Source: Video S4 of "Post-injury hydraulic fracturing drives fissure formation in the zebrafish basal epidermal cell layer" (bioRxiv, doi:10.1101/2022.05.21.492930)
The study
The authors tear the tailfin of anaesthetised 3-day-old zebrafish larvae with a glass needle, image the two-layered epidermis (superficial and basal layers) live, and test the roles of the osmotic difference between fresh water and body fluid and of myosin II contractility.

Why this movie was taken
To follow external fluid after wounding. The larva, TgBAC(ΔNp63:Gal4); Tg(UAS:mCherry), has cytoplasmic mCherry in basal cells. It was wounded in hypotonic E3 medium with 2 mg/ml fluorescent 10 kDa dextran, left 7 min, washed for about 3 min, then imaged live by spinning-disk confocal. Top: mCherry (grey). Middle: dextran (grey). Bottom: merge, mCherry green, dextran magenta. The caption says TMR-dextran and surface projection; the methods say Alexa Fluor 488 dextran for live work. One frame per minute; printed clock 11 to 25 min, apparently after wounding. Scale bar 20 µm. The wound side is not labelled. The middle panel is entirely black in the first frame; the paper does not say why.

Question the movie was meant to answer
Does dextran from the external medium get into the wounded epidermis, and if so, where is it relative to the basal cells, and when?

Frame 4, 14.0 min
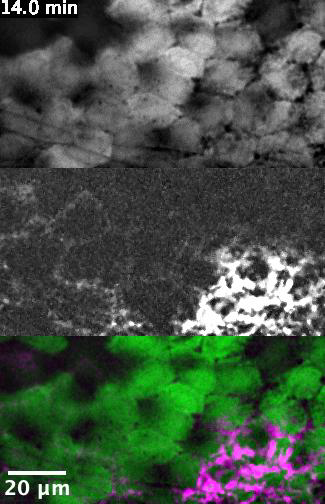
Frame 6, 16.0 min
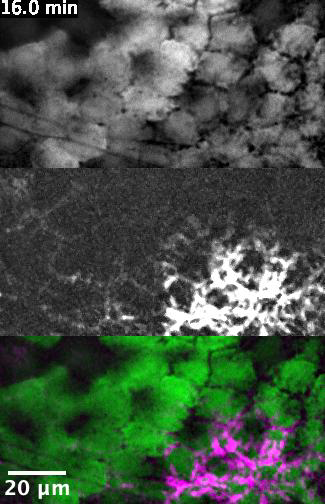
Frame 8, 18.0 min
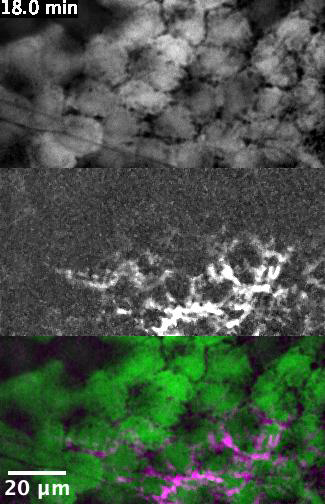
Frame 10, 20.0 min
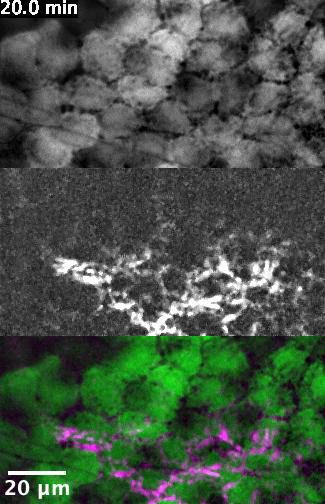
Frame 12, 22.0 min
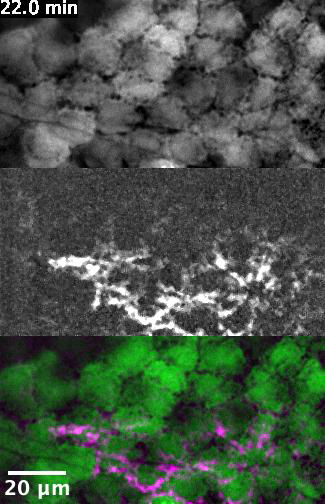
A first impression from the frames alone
Cell separation crosses the sheet as a slow wave. The frames show cells nearest the mesh becoming sharply outlined at about 14-15 min, the middle of the sheet at about 16-19 min and the far side at about 22-23 min, roughly 65 µm in about 8-9 min. Cells ahead of the wave stay confluent, so this is not a uniform focus change. Inference: an osmotic or pressure front moving through the tissue, or a relayed contraction in which each cell's retraction loads the next, could travel this way. Plotting distance against time could distinguish them: diffusion should slow with the square root of time, a relay should hold a steady speed.

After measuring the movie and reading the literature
Gaps between skin cells spread from the wound
After a tail-fin tear, the deeper skin cells of a young zebrafish come apart in an orderly wave moving away from the wound; this is real, but it is the main result the source paper already reports and measures.

What could not be tested comes first: the movie has no depth stack, no pressure or myosin reporter and no wound in view, so a cause cannot be read from it.

The wave itself is real in this larva. The deeper (basal) skin cells start as a continuous sheet, then dark clefts outline them region after region. After registration, 49 of 65 patches gained clefts in a clear step (3 lost them), from about 12.5 min on the right to 19.5 min on the left (rho -0.85; 9.3 µm/min). Non-overlapping patches agree (14 of 21, rho -0.74, p = 0.003). Four of the 49 lie more than two minutes off the line. Speed depends on patch size, 9.8-15.5 µm/min along x. The first reader's order is right, his times somewhat late.

A focus sweep is unlikely but was not excluded by a direct focus check, which was inconclusive. The case against it is biological: three of three other hypotonic panels show the same front, while the isotonic panel has scattered rises without significant order (21 of 72 patches, p = 0.13). In this larva dextran reaches 32 of the 49 opening patches in the same order; 17 never cross the threshold, and the lag varies with threshold.

The proposed causes are partly supported. The osmotic difference is required in the paper's blinded scoring (30/30 hypotonic, 0/11 isotonic) and myosin II extends the reach (80 vs 143 µm). My single blebbistatin panel shows a shortened burst with weak order, so propagation is reduced rather than abolished. A fluid front is the best explanation. A pure contraction relay is less likely, but the authors leave contractility within basal cells open.

All of this is the paper's headline: a wave at 21±10 µm/min, slowing after about 12 min, with this same larva in Figure 4A. The low speed here resembles the slow phase I measure in other larvae: two-speed fits give 43 then 7, 25 then 14, and 20 then 8 µm/min in S1, S5 and S6 vehicle.

The reader's distance-time test cannot be decided in this movie. In the others I first saw a square-root law beat a single constant speed, but the paper's two-phase description beats the square-root law in 14 of 15 fits. I withdraw that lead. Nothing new remains beyond a speed for one larva, and I score it low.

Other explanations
(1) Focus or tilted-sheet sweep, about 0.04. For: cells sharpen as the wave passes, and my focus check did not clear it: line contrast around the fin fibres at lower left rose from about 0.11 to 0.16-0.19 after 18 min, when clefts also open there. Against: EM and histology show real gaps (paper text and legends); dextran fills them in order; 3 of 3 other hypotonic panels show a front and the isotonic panel does not. (2) Cell-to-cell contraction relay as main driver, about 0.12. For: blebbistatin shortens reach; the authors leave cell-autonomous contractility open. Against: fissures form in 77% of 13 blebbistatin larvae and 0 of 11 isotonic larvae. Not directly tested. (3) Downstream of the migration or calcium wave, about 0.05: those run at 40 and 200 µm/min, faster than here; not tested in the same cells. (4) Drift carrying opened cells through the field: rejected as sole cause, since order persists after registration.

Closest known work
Source preprint 10.1101/2022.05.21.492930 (opened): same movie, event and measurement; nothing remains new except a speed for this one larva. Published as Kennard et al. 2023 Curr. Biol., seen only as a citation in PMC10656516. PMC7721437 (passages opened): same wound and lab, waves of cell movement (40 µm/min) and calcium (200 µm/min), faster; no passage matched 'fissure'. PMC10656516 (passages opened): hydraulic fracturing of adhered lipid vesicles under osmotic shock; same physics, no tissue wave. PMC12916771 (abstract opening only, not opened): about 50 µm/s osmotic signal to vessels.

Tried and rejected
Square-root front: first looked favoured over one constant speed, then beaten by a two-speed front. Column kymograph of the main movie: noisy, replaced by patch step fits. First scale-bar detection wrong, corrected. Fibre contrast as a focus control: inconclusive, region also contains opening clefts. Frame-shuffle null: uninformative on order. Opening without dextran: not pursued, threshold and washout dependent. Searches found no other report of such a fissure wave.

